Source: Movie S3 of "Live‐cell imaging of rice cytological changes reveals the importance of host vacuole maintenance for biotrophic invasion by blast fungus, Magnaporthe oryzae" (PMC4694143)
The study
The authors film rice leaf sheath epidermal cells carrying fluorescent markers for different cell compartments while the fungus, labelled in another colour, infects them, to follow changes inside the host cells.

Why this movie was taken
It is the second of two time-lapse examples of the host cytosol in a compatible interaction (virulent strain on a susceptible plant). The rice (cyto-GFP line) expresses AcGFP1 in the cytosol; the signal is also seen in the host nucleus. The fungus (TmC line) expresses mCherry in its cytosol. Sliced inner epidermis was mounted on agarose under silicone oil. Left panel: mCherry; middle: GFP; right: merge (fungus magenta, rice green). Each frame is a maximum projection of confocal sections through the outer half of the epidermal cells. 40 images, one every 30 min, from 18 h post inoculation for 19.5 h. Scale bar 20 µm.

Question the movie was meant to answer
Does the distribution or brightness of the host cytosol signal change during infection, and if so, when and in which cells?

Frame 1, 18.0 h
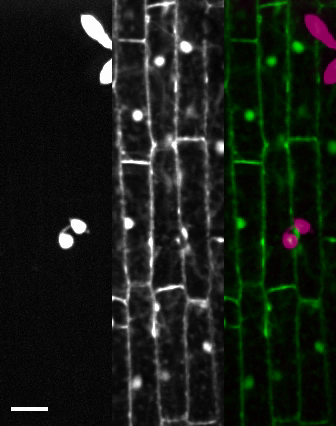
The system is a living file of rice sheath epidermal cells meeting a hemibiotrophic fungus, which must first grow inside living host cells. A large vacuole fills each rice cell and presses the cytosol into a thin layer against the wall, with fine strands crossing the interior. Free AcGFP1 maps that layer and also enters the nucleus, so it can report cytosol lost, thickened or redistributed when membranes fail. From other work, *M. oryzae* lands as a conidium, sends out a germ tube and builds an appressorium that pierces the wall, then spreads as invasive hyphae wrapped in host membrane. The movie asks whether the host cytosol changes as this proceeds, and whether only in the invaded cell or also in its neighbours.

At 18 h the host cells look alive and compartmentalised: bright nuclei, continuous peripheral cytosol and dark vacuoles in every cell. The mCherry-filled fungus still appears to be on the surface, as two rounded bodies joined by a thin tube, probably a conidial cell and its appressorium, with no branching hyphae. Host GFP is concentrated beside and beneath them, near a side wall. This may be cytoplasm gathering at an attempted entry site, with the larger spot possibly a nucleus, but one frame cannot show movement. The larger mCherry bodies at the field edge are probably parts of another conidium.

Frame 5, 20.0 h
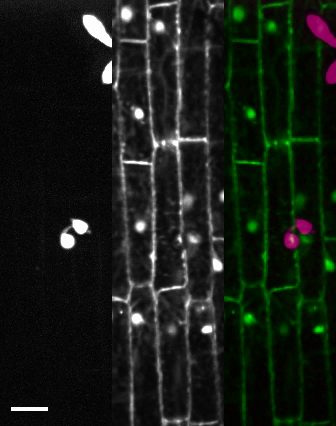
The rice cells are still alive and actively rearranging their cytoplasm, while the fungus has put no visible hypha inside them. Nuclei travel in cells throughout the field: one below the fungus covers roughly 35 µm, nearly all in the first hour, then parks near its cell's end. Cytosolic thickenings and strands come and go between time points. This is probably actin–myosin transport, and since cells away from the fungus do it too, it need not be a response to infection.

At the contact site, a small AcGFP1 spot stays put beneath the lower rounded body, ringed by a darker zone. That body is probably the appressorium, and the spot may be cytosol held at the penetration site, although fungal autofluorescence is possible. In the adjoining cell, the denser signal persists but reshapes into soft patches, one of which may be the nucleus. Continuous peripheral cytosol and dark vacuoles show no membrane failure.

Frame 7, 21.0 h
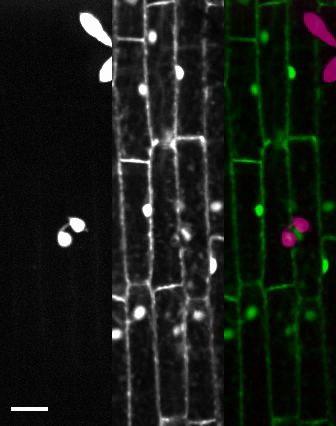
The rice cells keep their membranes intact and their cytoplasm moving, and the fungus still shows no mCherry-filled hypha inside them. Nuclear transport is reversible: in a cell below the contact site, the nucleus travels roughly 15 µm away from its end wall and comes back within the hour. Elsewhere several nuclei settle against side walls, so movement alone still does not mark infection.

The contact site changes subtly. Beneath the probable appressorium, the AcGFP1 spot dims while a thin ring around a darker centre becomes clearer. Host cytosol may be surrounding something that excludes it, such as a wall deposit or a very early fungal intrusion, although shading by the appressorium could also give a dark zone. In the adjoining cell, the main AcGFP1 patch narrows and shifts a few micrometres toward the shared wall, between the two fungal bodies, while fainter patches come and go. It is probably gathered cytoplasm or the nucleus. There is no sustained brightening or loss of host cytosol yet.

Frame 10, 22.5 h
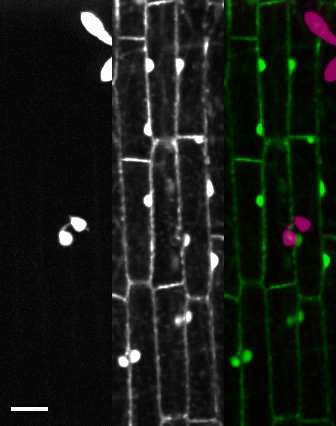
The host cell adjoining the contact site seems to be holding its nucleus beside the fungus while other cells keep moving theirs. The AcGFP1 patch there condenses into a compact half-oval against the shared wall, next to the probable appressorium, matching nuclei elsewhere. This favours the nucleus over gathered cytoplasm, and it shifts only a few micrometres. Meanwhile, nuclei in two cells away from the fungus travel about 20 µm, and another, below the site, appears to move roughly 17 µm away and return in the last half hour. Local anchoring, perhaps by actin, could explain the difference, as nuclei gather at penetration sites in other plant–fungus interactions. However, some distant nuclei also stay put, so chance remains possible.

Beneath the appressorium, the small AcGFP1 ring persists without enlarging, now faint with a brighter spot on its edge. No mCherry-filled hypha has appeared, so successful entry is unproven. Thin peripheral cytosol and dark vacuoles remain in every cell, showing no host collapse.

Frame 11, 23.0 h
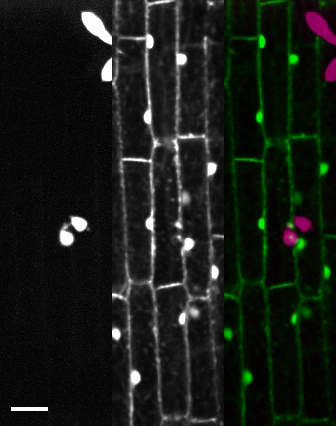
Most rice cells keep hauling their nuclei along the side walls, each cell steering its own. Two nuclei that faced each other across one wall below the fungus separate within the half hour, one going about 15 µm up and the other about 12 µm down. This argues against a shared pull such as tissue drift and fits separate actin–myosin transport in each cell. Another nucleus, below the site, dims and blurs, probably sinking toward the inner half of its cell, outside the imaged depth, rather than losing AcGFP1.

Beside the appressorium, the presumed nucleus becomes rounder but shifts only 2–3 µm, so local holding remains plausible. A softer, diffuse body above the fungus moves about 10 µm and passes from one cell's outline to the next across the line of their shared side wall. It is therefore probably a nucleus in the underlying cell layer, not a rival for this cell's own. A compact spot at the cell's end wall also disappears, perhaps passing cytosol.

A small AcGFP1 spot appears near the tube joining the fungal bodies, perhaps gathered cytosol or a passing strand. The ring persists, no hypha is visible, and host cytosol remains compartmentalised.

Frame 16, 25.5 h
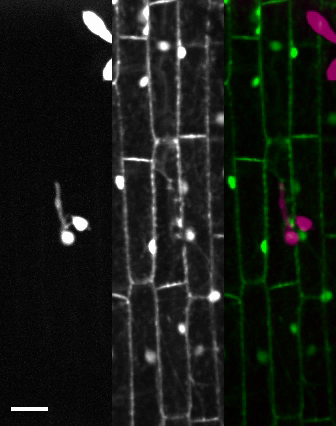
The fungus appears to have entered its first rice cell and begun growing as an invasive hypha, while the host keeps its cytosol compartmentalised. A thin mCherry filament appears beside the appressorium by 23.5 h and extends along the cell to roughly 25 µm by 25.5 h, about 8 µm/h after emergence. Its slender form suits a primary hypha, although the projection alone cannot exclude surface growth.

The hypha emerges where the AcGFP1 spot sat at 23.0 h, so that spot probably marked host cytosol at the entry site. Small AcGFP1 spots now lie near its tip, and a cytoplasmic strand reaches them from the opposite wall. This favours growth inside a living cell that redirects cytoplasm around the intruder.

The neighbour keeps one compact nucleus-like body beside the appressorium throughout, which supports local holding. The softer body above it crosses the line of the shared side wall at 25.0 h and comes back, so it probably belongs to the underlying cell layer. Peripheral cytosol and dark vacuoles persist, and nuclei elsewhere keep travelling, so entry has not caused collapse.

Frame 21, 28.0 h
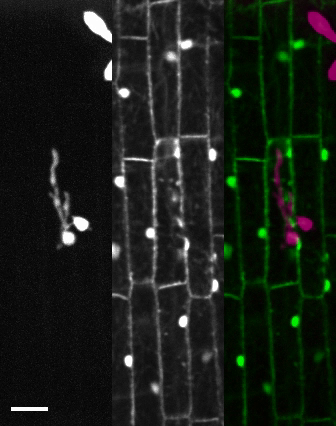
The fungus is colonising its first living rice cell, shifting from a single filament to a branching hypha. Its leading tip advances steadily, about 18 µm in 2.5 h (roughly 7 µm/h), and now lies about 6 µm from the cell's end wall without crossing it. A second branch appears near the base by 26.0 h and lengthens, and short side buds follow, including one behind the appressorium at 28.0 h. Branching within one cell's outline makes surface growth less likely, though the hyphae remain slender rather than bulbous.

The invaded cell keeps redeploying its cytosol around this growth. Strands form and dissolve near the tip; by 27.5 h a bright one spans the cell there, and denser AcGFP1 remains between it and the end wall at 28.0 h. Small spots alongside the hyphae are probably cytosol squeezed between fungus and vacuole. A diffuse, briefly ring-like patch is probably unrelated: it drifts in from the neighbour's outline across the line of the side wall between 26.0 and 27.0 h, as an out-of-focus nucleus in the underlying layer would. The cytosolic remodelling needs live, probably actin-supported cytoplasm. The vacuole still excludes AcGFP1, and neighbours show mobile nuclei but no sustained brightening.

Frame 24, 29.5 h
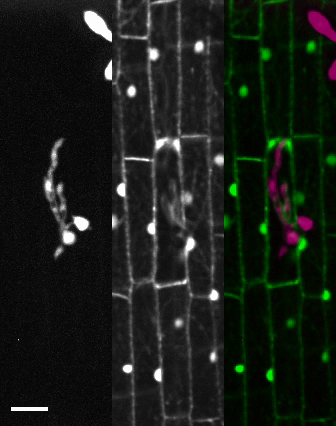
The invasive hypha has reached the end of its first rice cell, and the host has gathered cytosol around its arrival. The tip advances about 4 µm in the first half hour, then slows sharply; by 29.5 h it bends sideways at the end wall, with no mCherry beyond it. The wall is probably deflecting the tip. Growth shifts toward the rear: a side branch thickens, suggesting more bulbous growth, and another extends several micrometres past the appressorium toward the opposite end wall.

By 28.5 h AcGFP1 has condensed into two wedges in the corners flanking the tip, and they persist, unlike the earlier transient strands. The vacuole's edge there curves inward, so cytosol has probably filled space the vacuole gave up, whether by active streaming or by vacuolar rounding or shrinkage. Around the branches, spots give way to soft streaks, probably cytosol squeezed beside the hyphae. The vacuole still excludes AcGFP1, so its membrane appears intact. Neighbouring cells keep moving their nuclei and form no comparable wedges, so this redistribution appears confined to the invaded cell.

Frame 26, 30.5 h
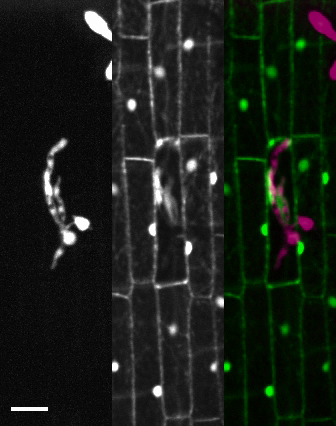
The invaded cell is shifting its cytosol from the hyphal tip to the thickened older hyphae, while its vacuole still excludes AcGFP1. By 30.0 h a bright band about 19 µm long forms between the thickest hypha and the side wall, and it persists. Both corner wedges shrink only afterwards, chiefly the one the bending tip turns toward, so the gathering there was reversible. This favours streaming or vacuole reshaping over permanent vacuolar shrinkage.

The streaks between the branches also merge into a denser spindle. This is probably cytosol squeezed by the hyphae, perhaps including the host nucleus, which I cannot identify securely. Bleed-through is unlikely, since the brighter conidia give no matching signal.

The fungus keeps growing within this cell: its rear branch advances about 6 µm, while the leading tip creeps sideways. A second nucleus-like body within one neighbour's outline moves roughly 16 µm in the last half hour; it probably lies in the underlying layer, since that neighbour's own nucleus sits beside the appressorium. Neighbouring epidermal cells form no comparable bands.

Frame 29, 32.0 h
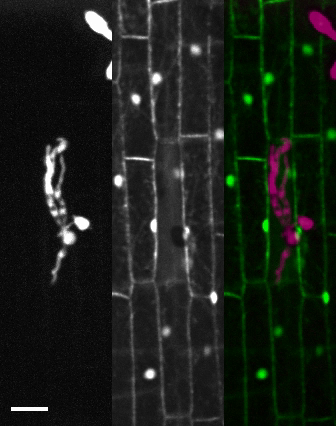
The invaded rice cell loses its compartments between 30.5 and 31.0 h, when its central vacuole most probably ruptures. The AcGFP1 band, spindle and corner wedges vanish together, and an even haze fills the former vacuole from end wall to end wall. Freed cytosolic protein would mix this way once the tonoplast fails; fading alone would not fill the vacuole space. Signal held within the cell outline suggests the plasma membrane still retains protein at first. The haze then loses about 40% of its excess over living vacuoles by 32.0 h, perhaps through leakage, proteolysis or vacuolar acid. The earlier wedges and band, which I attributed mainly to streaming, may instead have marked a vacuole shrinking before rupture, as other work reports for invaded rice cells (PMC8248803).

The fungus survives and keeps growing: its rear branch gains about 8 µm, and in the last half hour one front branch lengthens sharply while another appears. No hypha is seen in a neighbour, and neighbours keep dark vacuoles and mobile nuclei, so collapse is confined to the invaded cell. A dark disc under the appressorium favours shading for the earlier ring.

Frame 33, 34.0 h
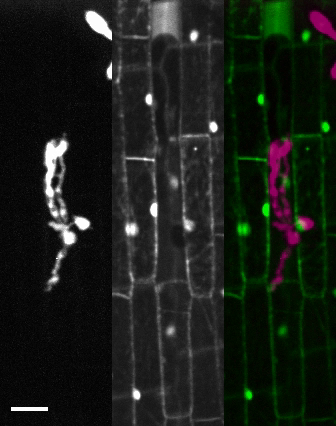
The disturbance has now reached a second rice cell, the one end to end with the invaded cell ahead of the front hyphae, before any hypha is visible in its imaged outer half. At 32.5 h its nucleus gives way to a larger, dimmer AcGFP1 wedge that is gone by 33.5 h. Meanwhile, AcGFP1 fills the cell's far end as a plug growing from about 6 to 18 µm, fastest after 33.0 h, and dimming by about a quarter in the last half hour. The remaining dark compartment bulges into the plug, as a rounded vacuole would; a retracting protoplast would more likely bulge the other way. Vacuole shrinkage, known to precede rupture in invaded rice cells (PMC8248803), is therefore likelier, perhaps with its water diluting the cytosol.

The fungus makes its first exit at the opposite end. By 33.5 h the rear tip lies about 4 µm past the wall shared with the cell behind, and at 34.0 h a faint AcGFP1 spot gathers around it, probably live host cytosol at the entry. That cell keeps thin cytosol and a dark vacuole. At 34.0 h a faint mCherry point also protrudes 2–3 µm from the front hyphae, possibly a second crossing. The first cell's haze keeps fading, and side neighbours keep nuclei moving.

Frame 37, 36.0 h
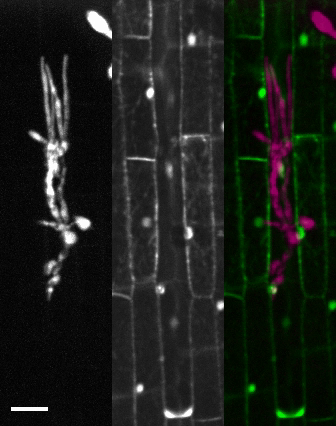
The second rice cell loses its compartments by 34.5 h: its AcGFP1 plug vanishes and an even haze fills the cell, then fades, as expected if the shrunken vacuole's tonoplast ruptures. At that moment only a stub of about 6 µm projects from the front crossing site. Three slender hyphae then extend roughly 45 µm past the wall by 36.0 h, at 22–30 µm/h against about 7 µm/h in the first cell while it was alive. Loss of the vacuole and turgor probably removes resistance, though better nutrition could also speed growth; in other work hyphae likewise turn filamentous after the first cell dies (PMC8248803).

A third cell, end to end behind the first, now repeats the warning sign, but after entry. The rear hypha lengthens to about 9 µm past the shared wall, while a compact AcGFP1 collar brightens at the crossing point and stays there as the tip moves on. It is probably host cytosol gathered around living entry, perhaps at a biotrophic interfacial complex, which host cytoplasm surrounds (PMC4802709). From 35.0 h a bright crescent forms and thickens at the cell's far end, deepest in the corners, which fits a rounding, shrinking vacuole.

Two side branches also appear to cross lateral walls. One side neighbour's nucleus moves off the wall to lie near a branch tip, but both these cells keep dark vacuoles.

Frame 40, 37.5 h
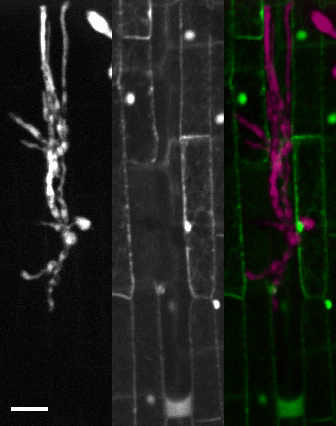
A third cell has lost its compartments, this time a side neighbour, and it shows vacuole shrinkage directly. At 36.0 h it is intact, with a short branch already across its wall; by 36.5 h its vacuole has rounded into at least two dark ovals, with AcGFP1 filling the corners and a broad bridge where the nucleus lay. Cytosol stays against the walls, so the vacuole is shrinking and the protoplast is not retracting. By 37.0 h an even haze replaces them, so the tonoplast has most probably ruptured. A rear branch then grows about 15 µm into the collapsed cell.

The cell behind may be following: its end crescent becomes a thicker, dimmer plug by 37.5 h, as if water from the vacuole dilutes the cytosol, while the rear tip gains about 6 µm.

The leading hyphae advance about 25 µm/h, then slow, and one bends, probably at the next end wall. The upper side neighbour has two branches inside yet keeps its dark vacuole and moves its nucleus, so entry precedes collapse.

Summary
The rice cells begin alive, each with a large vacuole pressing its cytosol into a thin peripheral layer and with a mobile nucleus. The fungus appears to enter one cell by 23.5 h. Its hypha grows at about 7 µm/h, branches, and reaches the end wall by 29.5 h, while the host gathers cytosol around the hyphae and in corners near the tip (28.5–30.5 h). By 31.0 h AcGFP1 fills the former vacuole as an even haze, so the tonoplast has most probably ruptured. The hyphae survive and keep growing. The rear hypha crosses into the cell behind by 33.5 h. The cell ahead is disturbed from 32.5 h and collapses by 34.5 h, and hyphae then run through it at 22–30 µm/h. A side neighbour shows its vacuole rounding up at 36.5 h and collapses by 37.0 h. The cell behind, entered alive, still carries a dense cytosolic plug at 37.5 h. The biotroph thus seems to live inside intact cells, outlast their collapse and repeat this in neighbours.

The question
Yes, both change. In the first invaded cell, cytosol thickens locally from 28.5 h, disperses between 30.5 and 31.0 h, and then fades (32.0 h frame). The cell ahead repeats this at 32.5–34.5 h and one side neighbour at 36.0–37.0 h. The cell behind has redistributed its cytosol but not dispersed it (37.5 h frame). Other cells keep peripheral cytosol and dark vacuoles, including an upper side neighbour already entered. Timing and cells are answered clearly for this one site. The mechanism is answered only partly: this movie has no tonoplast marker, though the study's tonoplast-marker movie and other work (PMC8248803) show vacuoles shrinking before they rupture. Absolute brightness loss is not answered. The overall AcGFP1 level stays nearly constant while nuclei dim and living vacuoles brighten everywhere, so the frames were probably rescaled, and only contrasts between cells in one frame are safe.

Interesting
Cytosol in the end-to-end cells collects at the far end, away from the fungus; ahead, this precedes any visible hypha, while behind it follows entry. A signal or water loss may spread from the dead cell, but other work infers that plasmodesmata close by then (PMC8248803), and a hypha in the unimaged inner half is possible. I am fairly sure of the pattern, unsure of the cause. Tonoplast and plasma-membrane markers, full-depth imaging, plus laser killing of one uninfected cell, would test it.

Hyphae grow three to four times faster in the collapsed cell ahead than in the living first cell. Lost vacuole and turgor resistance, or released nutrients, could explain this, but branch age and cell identity also differ. Puncturing vacuoles during infection and measuring many hyphae would help.

A compact nucleus in the uninvaded cell beside the appressorium stays within about 14 µm from 19.5 h to the end, while several others range over 30–48 µm. A second, softer body crosses side-wall outlines and is still moving inside the dead cell's outline, so it probably lies in the underlying layer. The compact nucleus may be held by actin as a defence response. My confidence in the holding is moderate and in its cause low. A nuclear marker, actin inhibitors and tracking at many sites would test it.

